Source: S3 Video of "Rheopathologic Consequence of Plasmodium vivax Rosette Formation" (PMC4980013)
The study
The authors take Plasmodium vivax-infected blood from malaria patients in Northwestern Thailand, thaw it, mature the parasites in culture, and measure how infected red cells deform and how they bind uninfected red cells (clusters called rosettes). They use micropipettes and microfluidic chips.

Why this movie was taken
It is one of several microfluidic videos comparing infected cells of different parasite stages, with and without rosettes. Here the cell of interest is a red cell infected with a trophozoite (a growing stage before the schizont) that has not formed a rosette; other red cells are in the same suspension. Cells are pushed through a PDMS chip with 4 µm slits, pre-coated with 1% BSA to prevent sticking, at a constant pressure gradient of 0.1 Pa/µm. Single panel, recorded with a colour camera; no fluorescent marker is described. The frames carry no labels, clock or scale bar, and the frame interval is not stated for this assay.

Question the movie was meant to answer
How does a non-rosetting, trophozoite-infected red cell behave when it meets a narrow channel opening under flow?

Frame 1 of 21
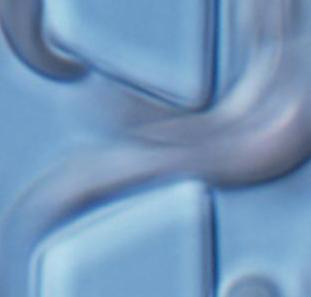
The system is a suspension of human red cells, some carrying *Plasmodium vivax*, being driven through a 4 µm gap between two PDMS pillars. A healthy red cell is about 8 µm across, but it folds and stretches through such gaps because it has no nucleus, has more membrane than its volume needs, and is backed by an elastic spectrin network around fluid haemoglobin. A trophozoite adds a bulky internal body, and the host membrane is remodelled. In other work, *P. vivax*, unlike *P. falciparum*, keeps its host cell fairly deformable. The test is whether an infected cell without rosetting partners can still squeeze through; the BSA coating should limit wall adhesion as a cause of any delay.

At this moment, red cells are already passing through the gap. Their haemoglobin-tinted bodies form long curved streaks that converge at the constriction and spread on both sides, so they are probably moving fast enough to blur within one exposure, and streak length can't be read as cell stretch. Another cell, more sharply outlined, bends around a pillar corner, showing how compliant the membrane is. A rounder cell lies beside the other pillar. No parasite or pigment can be made out, so I can't yet identify the trophozoite-infected cell, and one frame doesn't settle flow direction.

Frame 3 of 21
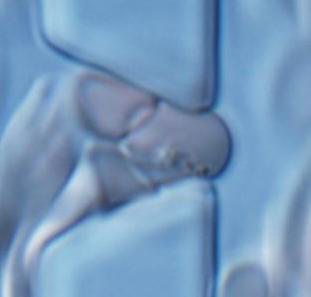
The trophozoite-infected cell has now reached the gap and is plugging it. It can be identified by the coarse dark granules in its interior, most likely haemozoin, the crystalline waste from haemoglobin digestion, lying in a textured region that is probably the parasite. Uninfected cells streamed through in the preceding frames, but this one is sharply outlined, so it has slowed or stopped.

Its smooth, haemoglobin-filled front bulges beyond the narrowest point as a rounded cap, while the granular part lies along one pillar, toward the rear and in the throat. The host membrane and cytosol have therefore yielded, and the parasite's bulk, or a swollen cell with less spare membrane, is probably what resists. The cap also settles the flow direction, from the wide funnel side outward.

Behind it, red cells crowd and deform against one another, and the exit is clear of streaks. Pressure-driven packing explains this contact without rosette adhesion.

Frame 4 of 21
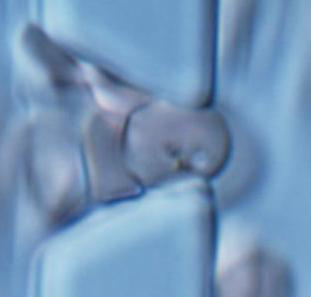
The trophozoite-infected cell is still held in the gap: its leading cap is no farther out than before, so the driving pressure has not yet overcome its resistance. The cell is not rigid, though. Its rear has rounded into a smooth, convex end, and the pigment granules, earlier strung along the pillar, now sit in a tighter cluster in the throat, with a clear round spot just ahead that may be a parasite vacuole. The parasite and host cytosol have probably shifted or rotated inside the trapped membrane, even though the cell as a whole has barely advanced.

The red cells behind it have rearranged. One now fills the funnel like a flattened plug against its rear, and another is drawn out along the opposite wall. Such changing contacts fit crowding better than stable rosette adhesion. The hazy rounded shape beyond the cap could be an out-of-focus passing cell or blur from the cap moving, so I don't count it as escape.

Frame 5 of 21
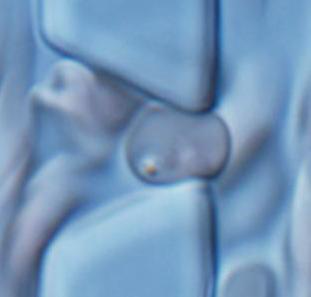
The trophozoite-infected cell remains lodged, with its front and rear where they were, but its contents have moved again. The pigment now appears as one compact, refractile spot near the rear membrane instead of a cluster in the throat. The parasite has probably turned or slid back inside the host cell, although a focus change could alter how the granules look. The cell forms a dumbbell, pinched between the pillars with a larger lobe still upstream. Its smooth, rounded ends suggest a taut membrane with little spare area, so cell volume and membrane area may limit passage as much as the parasite's stiffness.

The uninfected cell that had been flattened against its rear is gone, leaving fluid there, while another touches the upper side and one bends around the lower pillar. This easy separation strengthens the case against rosetting. The haze beyond the cap has given way to streaks, so it was probably a passing cell. Flow evidently continues around the pillars.

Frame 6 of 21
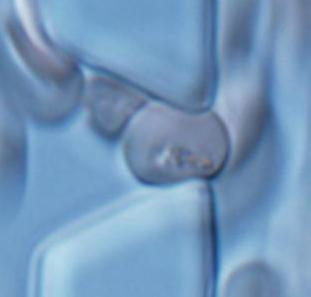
The trophozoite-infected cell is still stuck, with its cap and rear where they were, but its interior remains mobile. The pigment, one compact spot near the rear in the last frame, is now a row of granules running forward along the lower pillar into the throat, with a bright, textured patch behind it. The parasite has probably turned inside the host cell, showing its long side instead of its end, perhaps because fluid leaking past drags the membrane and stirs the cytosol. The parasite's own amoeboid movement or a focus change could contribute.

Because pigment can enter the narrowest part without the cell advancing, a stiff parasite jammed at the entrance looks less likely as the sole obstacle. A taut membrane with too little spare area fits better, though this is still inference.

An uninfected cell is now sharply outlined, wedged between the upper pillar and the infected cell's rear, so it is slowed there too. The lower side has cleared, so this contact still looks like queuing rather than a rosette.

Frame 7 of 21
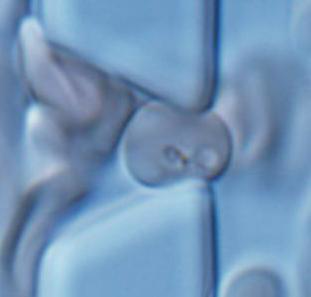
The trophozoite-infected cell still holds the gap while its contents turn over again. The row of granules has condensed into a small dark ring and a refractile speck in the throat, and a clear round body now sits ahead of them, about level with the narrowest point. A similar spot lay ahead of the pigment three frames ago, so it is probably a real parasite structure, perhaps a vacuole, that rotates in and out of view with the pigment. Because parasite material can reach the throat while the rear lobe barely moves, the limit still seems to lie at least partly in the cell's volume and taut membrane. The cap may be slightly farther out, but too little to call progress.

Upstream, several red cells have piled in, folding against the upper pillar and draping around the lower one. Their pliability contrasts with the smooth, rounded infected cell. Even with this crowd behind it, it has not been pushed through, and a visible margin along much of its rear argues against rosette binding.

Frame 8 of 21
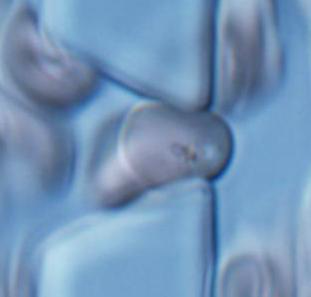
The trophozoite-infected cell remains trapped, and for once its contents have kept their arrangement. The pigment ring and refractile speck still lie in the throat with the clear round body just ahead, only slightly farther forward. The parasite may have settled with this end leading, its turning now limited by the narrowing space around it, though one interval can't show that it is held there. The cap is smoothly rounded but barely farther out, as expected if a taut membrane is balancing the driving pressure.

The crowd upstream has dispersed, so those cells were not bound to it or lastingly to one another. A single uninfected cell now lies against the infected cell's rear, moulded into a thin crescent with a thicker end wedged at the lower pillar. It yields around the rounder infected cell, probably pressed there by flow. This contact is close enough that only its later release would exclude adhesion. Another red cell folds around the upper pillar's upstream corner.

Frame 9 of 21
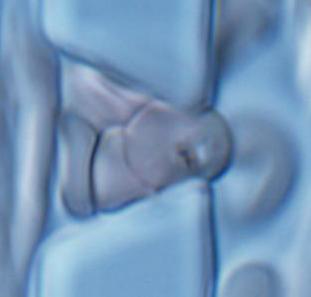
The trophozoite-infected cell has become the cork for a jam: uninfected red cells have packed the funnel behind it and come nearly to rest, shown by their sharp outlines beside a blurred cell still sweeping across the funnel mouth. At least three fit together with narrow, gently curved borders, one along the upper pillar and two stacked toward the lower one. Such close packing needs only pliable membranes and pressure, so it is not evidence of a rosette. Whether the crescent-shaped cell from the last frame is still among them can't be told, so its possible adhesion stays open.

The infected cell's cap and convex rear have not moved, so the crowd adds no push sufficient to free it; by sealing leaks, it probably diverts flow to neighbouring gaps. Inside, the pigment still lies behind the clear body, but the pigment ring has become a steep dark bar and the clear body has slipped about half a micrometre back toward it. The parasite is therefore steadier than in earlier intervals but not locked in place, and has probably tilted slightly. The hazy round cell beyond the cap is probably passing downstream, since the infected cell remains intact behind it.

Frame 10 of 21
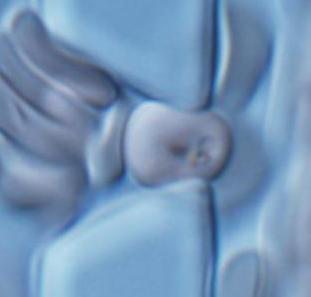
The jam has broken up while the trophozoite-infected cell still holds the gap, its cap no farther out. The red cells that were fitted tightly behind it have gone or shifted, and its rear corners have rounded off the pillar walls. The rear lobe was probably partly moulded by its neighbours and has recoiled, as an elastic membrane would. A slim red cell, perhaps seen edge-on, now lies behind it across a thin margin, so the earlier close contacts look reversible and rosetting less likely. Farther upstream, elongated red cells arrive side by side around the upper pillar's corner, probably aligned by flow and crowding.

Inside, a ring of refractile granules now occupies the front of the throat, where the clear body lay, with a dark patch behind. The parasite has probably turned again, so the steadier arrangement of the last two intervals did not last, though focus may add to the change. Granular material reaching the exit without releasing the cell again points to the rounded rear lobe, roughly 5 µm across against a 4 µm gap, as part of the obstacle.

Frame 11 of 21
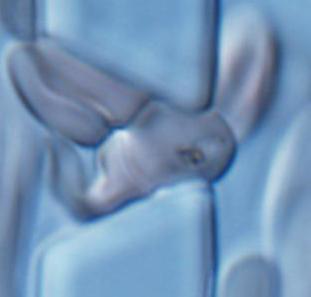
The trophozoite-infected cell is still caught, but it has edged forward: its cap protrudes about 0.2 µm farther than in the last frame, the first step in this arrest larger than the small frame-to-frame variation. Uninfected cells have jammed behind it again, and its smooth, convex rear can no longer be clearly separated from them. Two red cells lie moulded side by side along the upper pillar, while a creased body reaches back along the lower one. That body is probably an uninfected cell folded over the infected cell's rear. If it is instead the infected cell's own rear drawn out of shape, its membrane has more slack than I inferred and my taut-membrane explanation weakens. The renewed packing may have added to the push, though the previous jam brought no advance.

Inside, the pigment is again a compact speck in the throat with a clear round area ahead, at the base of the cap and about as far forward as it has been before. The parasite has probably turned once more.

Downstream, a sharply outlined red cell beside the upper pillar touches or overlaps the cap. It may simply be slowed in the pillar's sheltered wake; one contact can't show adhesion.

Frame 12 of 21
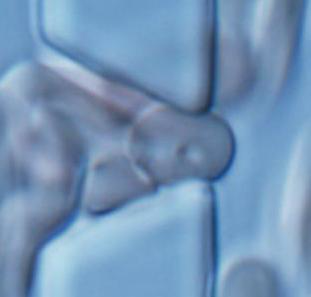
The trophozoite-infected cell is still held, but its own outline is readable again: a smooth, convex rear faces the funnel, with a bright margin separating it from the cells behind. That rear sits about 0.3 µm deeper in the funnel than before the last jam formed, and the cap has kept most of its gain, so the whole cell has crept slightly into the gap. The creased body has gone without drawing the rear out of shape, so it was most likely a folded uninfected cell, and the challenge it posed to the taut-membrane explanation weakens. The rear lobe is only modestly wider than the throat; a small excess may be enough to hold the cell if little membrane area is spare.

Inside, a clear round body edged by a dark spot sits in the throat, while the refractile pigment speck has faded, probably through another small turn or a focus shift.

Uninfected cells have been replaced again: one is moulded into a wedge on the lower pillar, another is stretched along the upper pillar, and a blurred crowd is arriving behind. The downstream cell has left the cap, so that contact was transient and not stable adhesion.

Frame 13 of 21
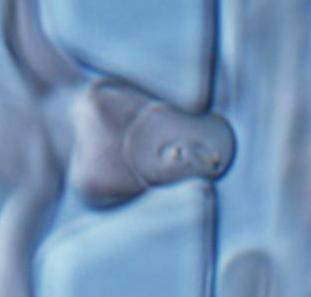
The trophozoite-infected cell remains wedged, with its cap and convex rear almost unchanged, but its parasite material is now spread lengthwise through the gap. A clear oval holding a refractile speck lies in the throat, while a second, ring-like area with dark pigment reaches into the base of the cap, past the narrowest point. The parasite has probably turned its long side into view, or stretched, as amoeboid *P. vivax* trophozoites can; two parasites in one cell, or a focus change, can't be excluded. Because pigment-bearing material fits through the slit while the cell stays put, the case weakens further for a rigid parasite as the only block, and host-cell volume with limited spare membrane remains the likelier limit.

Uninfected material now spans the funnel and moulds closely against the infected cell's rear, either as one folded cell or two overlapping cells. Their boundary remains distinct, and earlier contacts came apart, so packing is still likelier than rosetting.

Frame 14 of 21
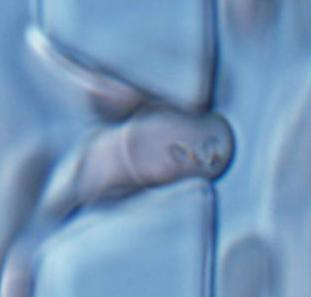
The trophozoite-infected cell is still held at the gap, but its parasite material has shifted forward by roughly half a micrometre. Two structures are again visible: a dark-edged ring in the throat, and a clear, dark-edged body that now straddles the exit at the base of the cap, with pigment granules between and beside them. A pigment ring with a clear body ahead of it was also seen several frames earlier, so one parasite turning back to show the same two parts is the simplest reading; two parasites in the same host cell can't be excluded. The cap has not advanced, so getting this material to the exit doesn't free the cell. Host-cell volume and limited spare membrane remain the likelier brake.

The uninfected cells behind it are rearranging. One is pressed broadly against the infected cell's rear, which looks slightly flatter, and tapers back along the lower pillar. Another is wedged against the upper pillar, drawn into a teardrop with a long tail, and fluid has opened between them. The rear contact remains close, but this shifting arrangement still fits flow-driven packing better than a stable rosette.

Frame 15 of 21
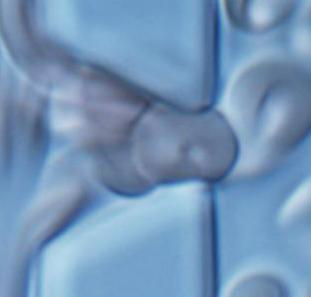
The trophozoite-infected cell is still in the gap, but it has begun to advance as a whole: cap and rear have both moved forward by about a quarter of a micrometre since the last frame, the clearest joint step so far. Its end-to-end length is about the same as early in the arrest, roughly 6.4 µm, so the cell is sliding deeper and not just stretching its cap. Slow membrane yielding under steady pressure, or a push from the cells packed behind, could cause this; the frames don't separate them.

Inside, the view has changed back to one seen three frames ago: one clear round body with a small dark spot beside it in the throat, and faded granules. The parasite has probably turned end-on, hiding one part behind the other, or left focus.

Uninfected cells have repacked behind it. A wedge on the upper pillar and a rounded lobe toward the lower one press against its rear, perhaps as one folded cell, while another stretches toward the lower pillar's upstream corner. Downstream, a red cell with a central dimple lies against or over the cap. Its discoid form shows the spare membrane that the smooth, rounded infected cell seems to lack, and this contact alone doesn't indicate rosetting.

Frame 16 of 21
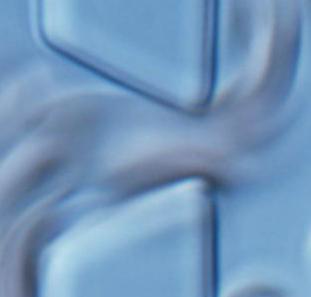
The trophozoite-infected cell has cleared the gap, most likely squeezing through downstream, so its block was a long delay and not a permanent arrest. The release itself fell between frames, but the driving pressure points forward, and red cells now stream through the throat as blurred bands that bend around the upper pillar beyond it.

After many frames of near standstill, the cell left within one interval. That fits a threshold: while the wider rear stays outside, membrane tension balances the pressure, but once the widest part enters, resistance falls and the cell shoots out. The joint advance of cap and rear in the preceding interval was probably its start. Slow membrane creep, a turn of the parasite or a push from the packed cells could have tipped it.

The jam behind it dissolved too, and nothing visibly remains on the pillars, supporting mechanical trapping over rosetting or wall adhesion. Whether the infected cell survived intact can't be told, because it is not identifiable downstream.

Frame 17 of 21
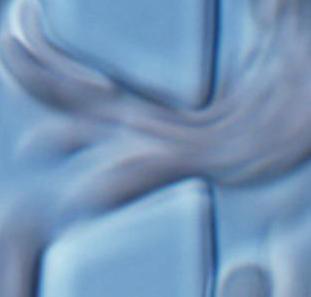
With the trophozoite-infected cell gone, uninfected red cells keep pouring through the gap, so the slit itself stayed open and the long block came from that one cell. Two streams now hug the opposite pillar walls, merge in the throat and fan out beyond it, mostly curving around the upper pillar. Several cells probably pass close together, each folding and extending within a fraction of the time the infected cell was held, although blur prevents measuring their stretch.

The cells still speed up on the way in: one bending around the upper pillar's upstream corner has a fairly crisp edge that softens toward the throat, as expected where the channel narrows and flow accelerates. A smaller, tapered cell between the streams points into the gap.

The smooth, rounded cell beside the lower pillar downstream is not a candidate for the escaped infected cell: a cell has sat in that spot since before the block began, probably sheltered in slow wake or lightly held. The infected cell itself has probably been carried out of view.

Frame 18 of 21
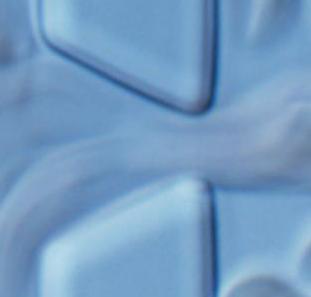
Uninfected red cells now cross the gap in a sparser flow. The two dense streams have given way to one faint, smooth band that rounds the lower pillar's upstream corner, runs through the throat and continues beyond it. This is probably one cell, or a few in file, moving so fast that each point is occupied for only a small part of the exposure. Part of the released backlog may have drained, or fewer cells may simply be arriving. The band keeps its course through the narrowest point without a sharp, halted outline, so passage is quick, in contrast to the infected cell's long arrest.

The upper pillar's sloping wall is bare, and fluid separates the band from much of the lower one. No cell or fragment is left stuck there, which fits the BSA coating working and mechanical trapping as the cause of the block.

Downstream, the long-resident rounded cell is still beside the lower pillar and another clear edge shows farther out, probably in slower fluid. Neither shows pigment, so the infected cell's fate remains unknown.

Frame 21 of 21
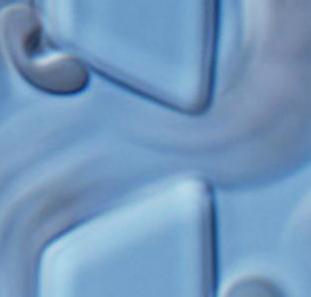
Uninfected red cells keep passing through the gap, but not evenly: since the last note the flow thickened into several intertwined streams, thinned to one band, and now runs as broad streaks again. The supply of cells reaching this gap is therefore uneven, and sparse moments are lulls. None of the cells plugs the gap.

One red cell, sharply outlined and so briefly slowed, is draped around the upper pillar's upstream corner. The flow divides there, probably pulling its two ends toward neighbouring gaps. Its rounded lobe and bent, thinner body show spare membrane over fluid haemoglobin. It shows no clear pigment; the dark patch in its bend is probably a fold or shadow. A blurred cell at this corner earlier left it bare one frame later, so such hang-ups can be reversible.

The rounded cell beside the lower pillar lies almost exactly where one lay at the start, before the infected cell arrived. It sat a little closer to the gap's exit during the block, so it is probably held loosely in sheltered fluid and not firmly stuck. Overall, this non-rosetting trophozoite-infected cell was delayed, not permanently stopped, though one cell can't establish how typical that is.

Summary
The chip tests whether a red cell can fold and stretch through a gap narrower than itself. Uninfected cells do this quickly because they have spare membrane around fluid haemoglobin, and they streak through in frames 1–2. By frame 3 a trophozoite-infected cell, identified by its probable haemozoin granules, plugs the gap with a rounded cap protruding downstream. It stays there through frame 15 while its contents repeatedly change arrangement. Parasite material reaches the throat and the base of the cap without freeing the cell, so host-cell volume and limited spare membrane probably contribute to the block. The cell is not quite still: taking the gap as 4 µm, cap and rear both moved forward by about 0.5 µm between frames 6 and 15, mainly around frames 11–12 and 15, while the cell's length stayed near 6.4 µm. Uninfected cells pile up behind it and separate again, notably in frames 9–10. By frame 16 the cell has gone, most likely downstream, and flow resumes, continuing unevenly through frame 21. The frame interval is unknown, so the delay can't be given in seconds.

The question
This non-rosetting trophozoite-infected cell enters the slit partway, lodges as a smooth plug, advances very slowly and then clears suddenly. Frames 3–15 show the arrest, and frame 16 shows the open gap. Uninfected cells passing in frames 1–2 and 16–21 show that the slit was not generally blocked. Contacts with neighbours come apart, supporting crowding over rosetting; in the paper's rosette movie, by contrast, a partner cell stays against the trapped cell's front over long stretches. The movie answers the question clearly for this cell's delay, but only partly overall: release falls between frames, the interval is unstated, and there is one infected cell. It can't separate membrane limits, parasite bulk and cytoplasmic viscosity, or show whether the cell survived. The rounded cell downstream beside the lower pillar is not the escaped cell, because a cell sat there before the block.

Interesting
First, the infected cell's pigment and clear body move while its outline stays nearly fixed (frames 4–15). The parasite may turn passively as leaking fluid drags the membrane, or move actively. The paper's schizont movie favours the passive reading: the trapped schizont's contents also change from frame to frame while its neighbours are being exchanged, and become steady once a neighbour stays seated behind it and probably seals part of the leak. I am fairly confident of rearrangement, and moderately so that flow drives it. Fast, multi-focus imaging with motility inhibitors, or trapping without flow, could test this.

Second, slow creep precedes sudden release. Because cap and rear move forward together, the cell seems to slide deeper more than stretch. Viscoelastic yielding of the membrane skeleton may bring the wider rear, roughly 5 µm across, to a threshold. I am fairly confident of the creep, but have low confidence in the mechanism. Timed imaging at several pressures, with cell area and volume measurements, would test it.

Third, the trapped cell makes pliable uninfected cells queue and pack behind it. One infected cell might therefore transiently obstruct narrow vessels without adhesion. I am confident of the jams, but their importance in the body is speculative. Varying haematocrit while measuring flow through neighbouring slits would show how much each arrest costs.

